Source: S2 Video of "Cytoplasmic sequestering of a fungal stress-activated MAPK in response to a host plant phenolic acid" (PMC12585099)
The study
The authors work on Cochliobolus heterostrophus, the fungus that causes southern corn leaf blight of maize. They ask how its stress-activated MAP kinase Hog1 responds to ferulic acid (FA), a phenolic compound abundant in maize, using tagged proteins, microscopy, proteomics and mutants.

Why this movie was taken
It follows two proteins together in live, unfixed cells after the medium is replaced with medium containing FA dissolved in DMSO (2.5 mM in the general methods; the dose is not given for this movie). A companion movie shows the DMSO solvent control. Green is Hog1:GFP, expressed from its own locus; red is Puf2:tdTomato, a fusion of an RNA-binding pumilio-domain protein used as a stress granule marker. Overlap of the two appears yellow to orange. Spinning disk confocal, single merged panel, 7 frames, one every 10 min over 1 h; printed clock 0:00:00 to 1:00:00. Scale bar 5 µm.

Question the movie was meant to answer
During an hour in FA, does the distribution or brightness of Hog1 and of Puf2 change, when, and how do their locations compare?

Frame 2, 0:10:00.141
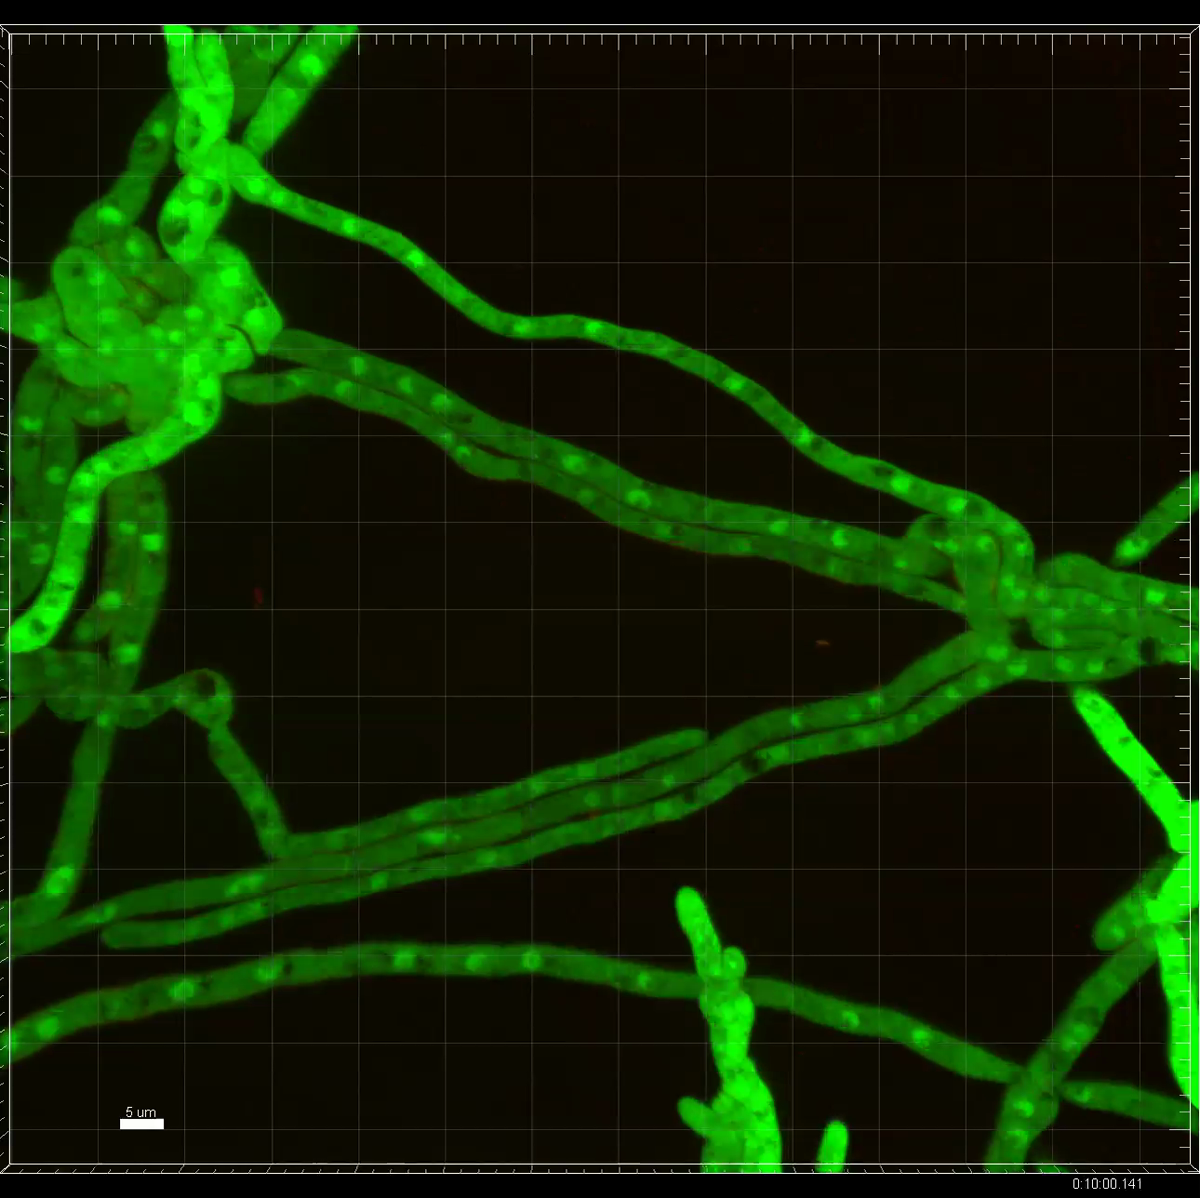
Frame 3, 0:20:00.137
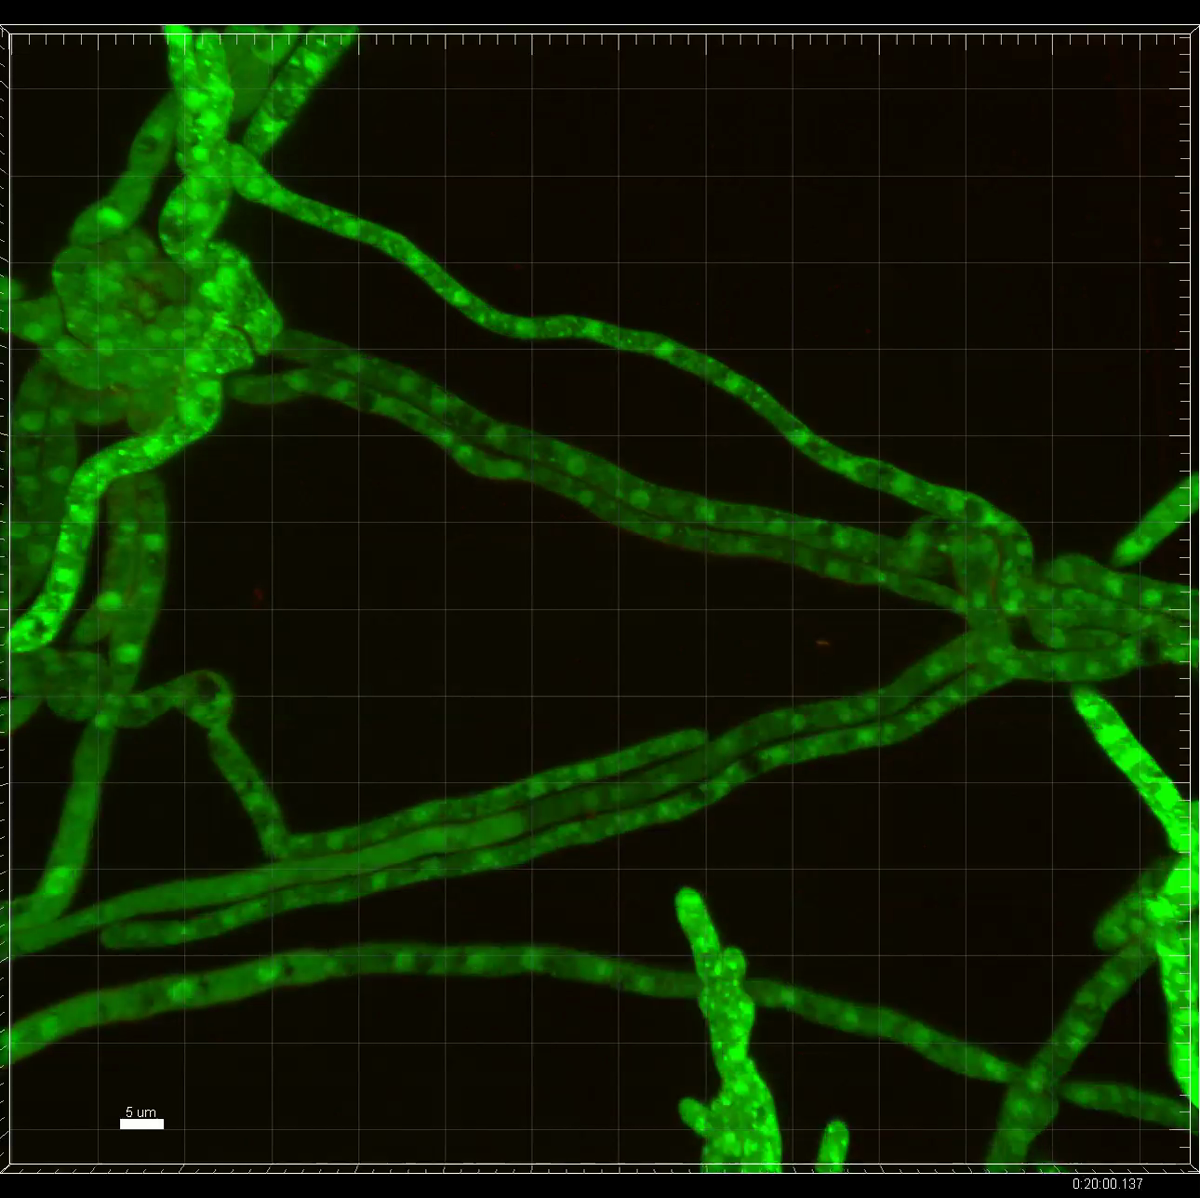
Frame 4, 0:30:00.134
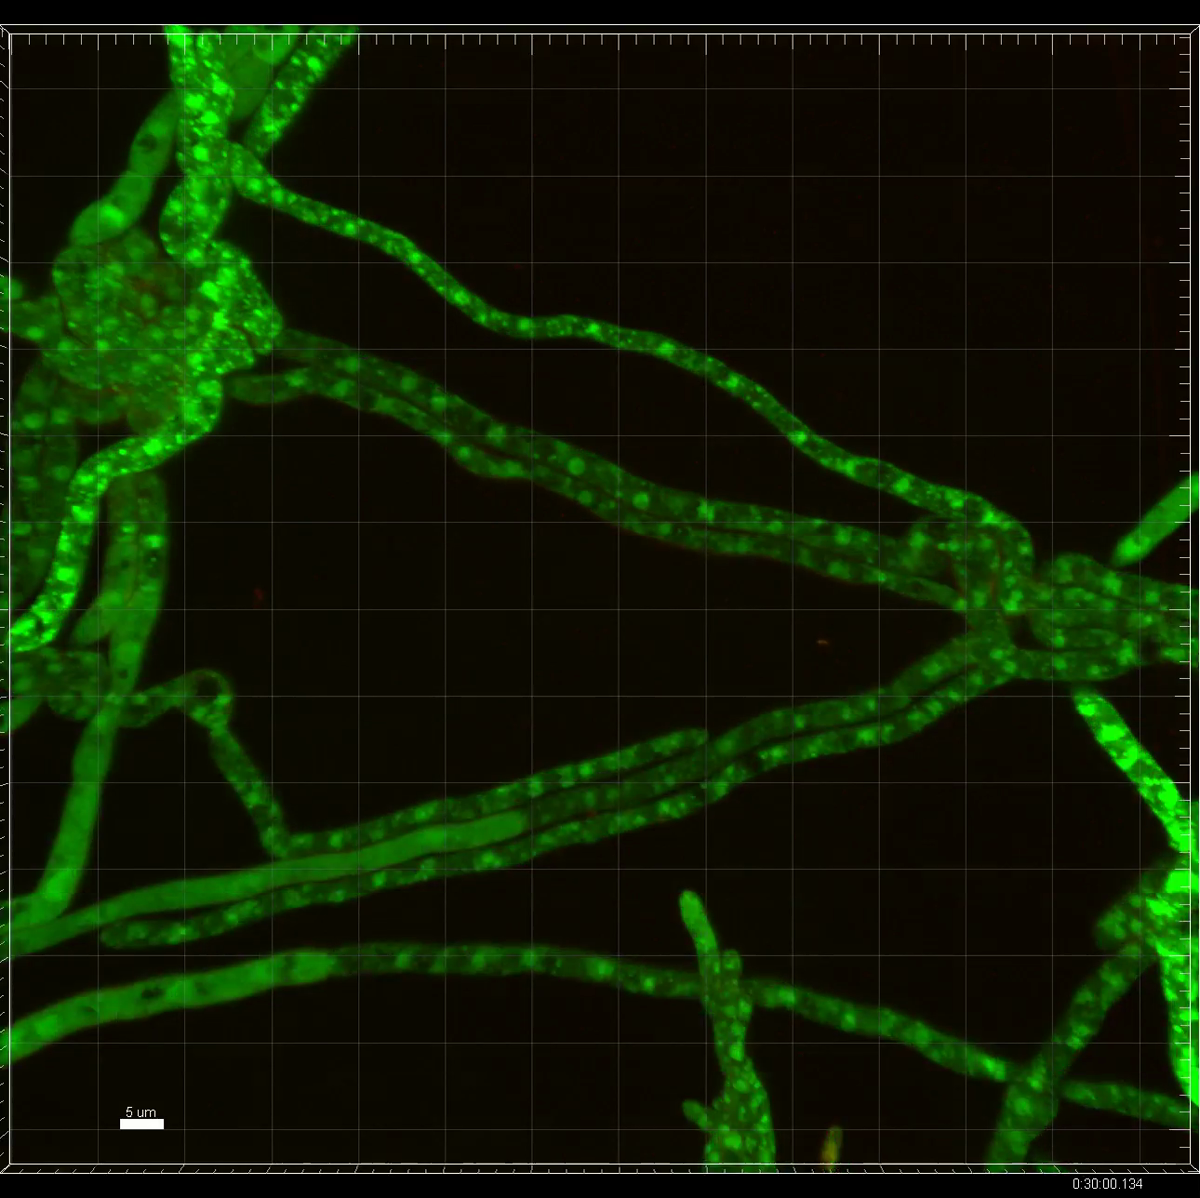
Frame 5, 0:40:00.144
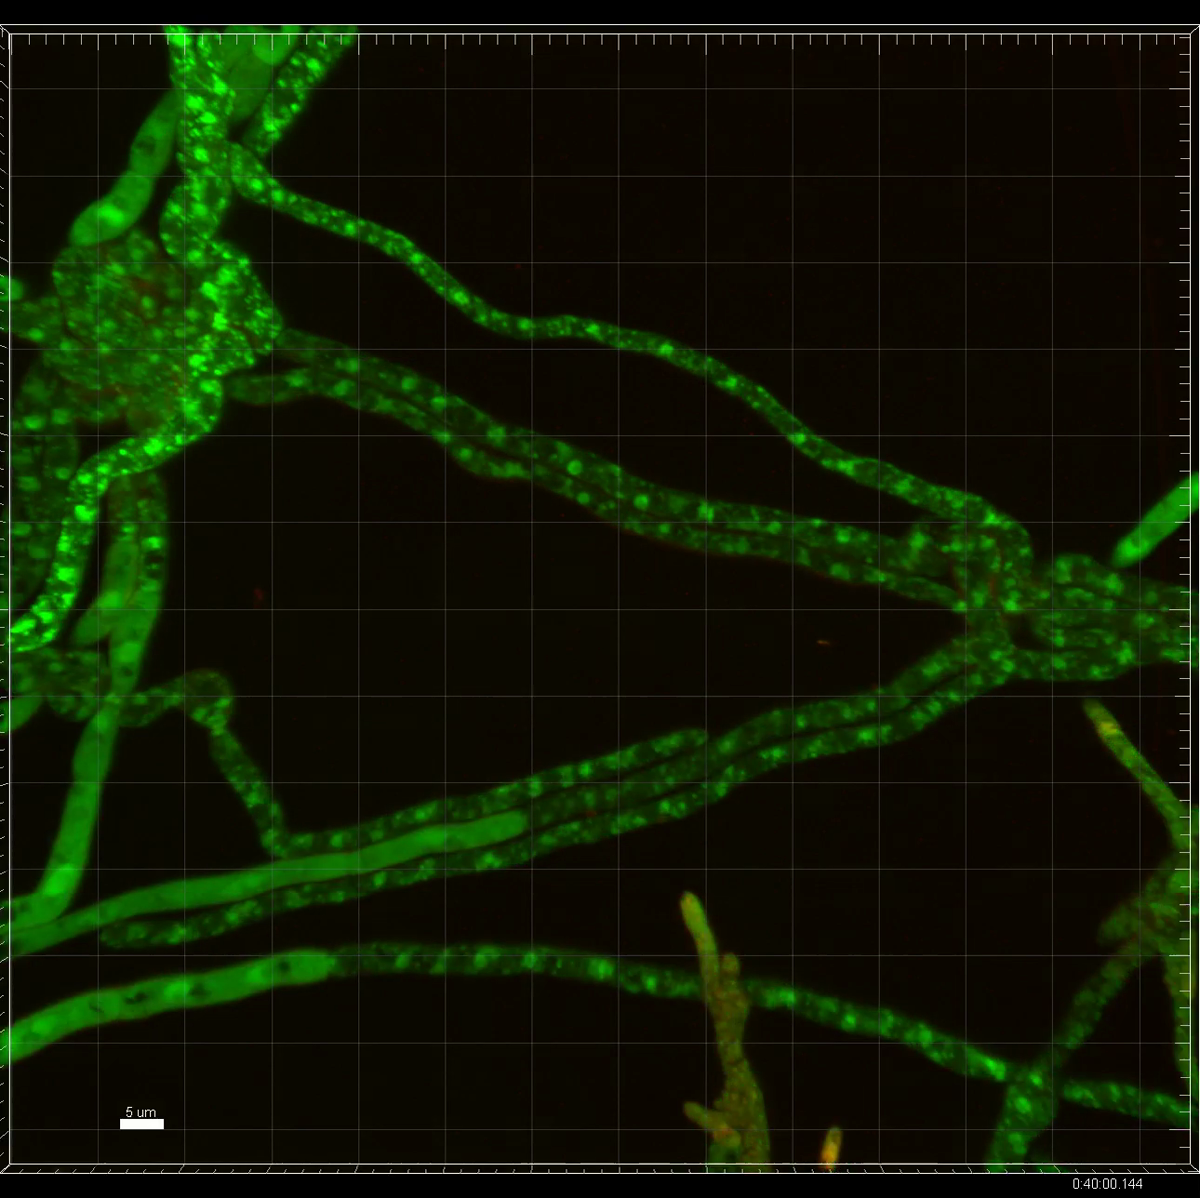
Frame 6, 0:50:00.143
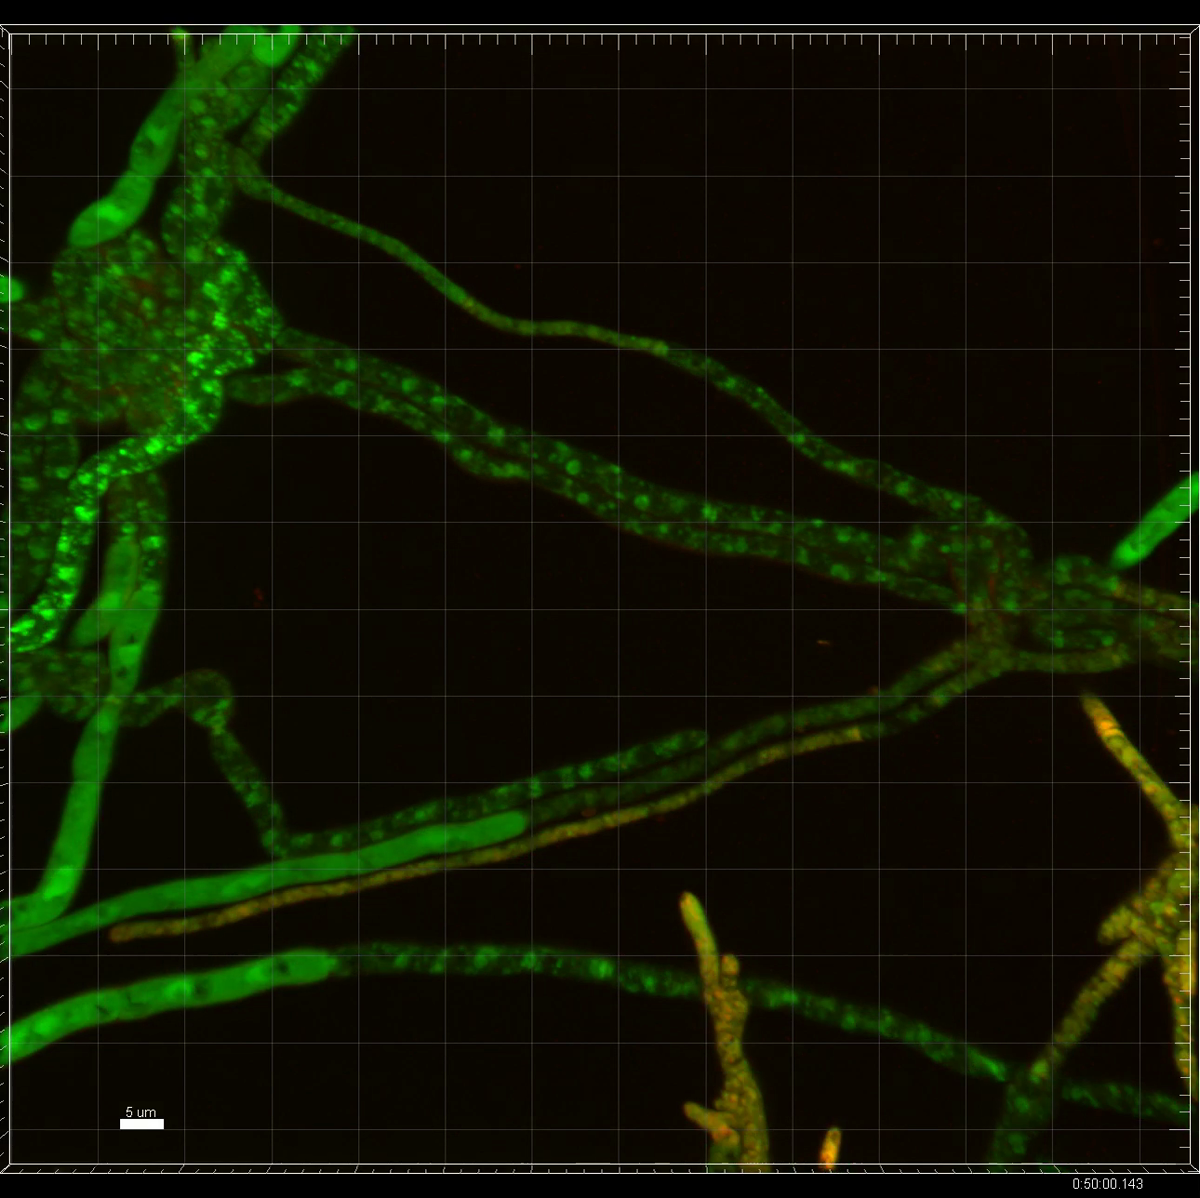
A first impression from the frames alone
Hog1 gathers into many submicrometre foci 10-30 min before any strong Puf2-channel signal, with no visible Puf2 partner. Frames: cytoplasm nearly smooth at 10 min is punctate by 20 min and densely so by 30-40 min, while these same hyphae show no matching Puf2 foci. Established: stress granule markers normally become punctate when granules form. Inference: the early foci may be Puf2-free condensates, Hog1 on an organelle, or granules whose Puf2 is too weak to see in a merge. If truly Puf2-free, Hog1 condensation would precede or be independent of Puf2 granules.

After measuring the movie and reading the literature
Hog1 clusters form before Puf2 signal rises
In this fungus treated with ferulic acid, the kinase Hog1 gathers into small cytoplasmic dots mostly 10-30 minutes before the red Puf2 signal rises, which is real in the pixels but is stated and plotted by the source paper itself.

What this movie cannot settle comes first: whether the early dots are free of Puf2, whether they are condensates, and whether free GFP would do the same. Those need raw channels and control strains.

What it does show agrees with the first reader. In ferulic acid, Hog1 leaves a nearly smooth cytoplasm at 10 min and gathers into dots that are visible in bright hyphae by 20-30 min. Small-spot contrast rises from 0.035 to 0.082, against 0.027 to 0.036 in the DMSO movie. The dots hold their places without drift. Of 144 tiles of hypha, 125 became punctate; 83 of those also turned red. Dots came first in 74, in the same frame in 9, and red came first in none; a stricter threshold gives 62, 18 and 2 of 82. Lags are mostly 10-30 min. All tiles come from one field. Counting raw green peaks, by contrast, did not separate drug from solvent.

Red is slightly raised at the dots, but so is blue, where nothing fluoresces, and the control shows the same: it is colour compression. Corrected red at the dots is zero within error at 20, 30 and 40 min. Simulated red dots at 10% of green strength were detected; those at 3-5% were not. 'No strong Puf2 partner' stands; 'Puf2-free' does not.

The interpretation, that Hog1 gathering precedes or is independent of Puf2, is the authors' own. Their text says Puf2 arrives at previously formed Hog1 foci, and that foci form in a puf2 deletion. Fig 4C's legend gives 20 and 40 min. S6B is a crop of this very movie and S6C plots the red curve over six fields. Mitochondria, peroxisomes and FRAP were also examined. The finding is ordinary and already in print.

One side observation remains. When a compartment turns red, the green pattern changes abruptly: frame-to-frame correlation drops to a median of 0.50 in 74 tiles, from 0.85 before, and the late red matches the late green far better than the earlier dots. That fits loosely with 'Puf2 joins existing foci'. Against it, contrast fell in only 10 of the 74 tiles, a third keep much of their pattern, and shrinking hyphae would also lower correlation. Cause is untested; I give it 30%.

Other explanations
1) Puf2 present but too dim: not excluded below about 10% of green amplitude. About 50% that some is there; it does not undo the puf2-deletion result. 2) Organelle: mitochondria rarely overlap and peroxisomes are larger, fewer and distinct; others untested. About 10%. 3) GFP aggregation or cytoplasm collapse: no free-GFP control; against it, mRNA foci form in untagged WT and hog1 deletion, and native Hog1 is found in the foci fraction. About 10%. 4) Drift, bleaching or codec making the dots: green mean falls 126 to 63, but stable positions and the DMSO trace argue against. <3%. 5) Late red is broad-spectrum emission or altered dying compartments rather than Puf2 recruitment: whole compartments fill, both channels share a texture, and FA causes rapid cell death; against, Puf2 abundance rises with FA in proteomics. Untested: no untagged red control found. About 35%; does not affect the early foci.

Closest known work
PMC12585099 (source, opened): same movie, same order, same conclusion; nothing is left as new in the submitted finding. PMC12505964 (opened by keyword): 2.5 mM FA makes yeast Pab1-GFP and Gus1-GFP punctate; same stimulus, other markers, no Hog1/Puf2 ordering. PMC7910936 and PMC13099451 (listing only, not opened): FA dephosphorylates Hog1; curcumin-induced Hog1 activation depends on stress granules. Heat-shock p38/Sty1 granule papers are cited by the source and were not opened.

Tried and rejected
Counting green peaks (does not separate FA from DMSO). Red excess at foci as weak Puf2 (blue rises equally). Drift or repeated frames. Automatic focus width (merged with nuclei). Registering tiles by +/-6 px to match early foci to late red (still low). My first wording that foci 'fade' at red onset: contrast fell in only 10 of 74 tiles, so narrowed to pattern replacement. My first lag of 20-40 min: tile lags are mostly 10-30, as the first reader said. Search for red autofluorescence of dying hyphae (nothing relevant).

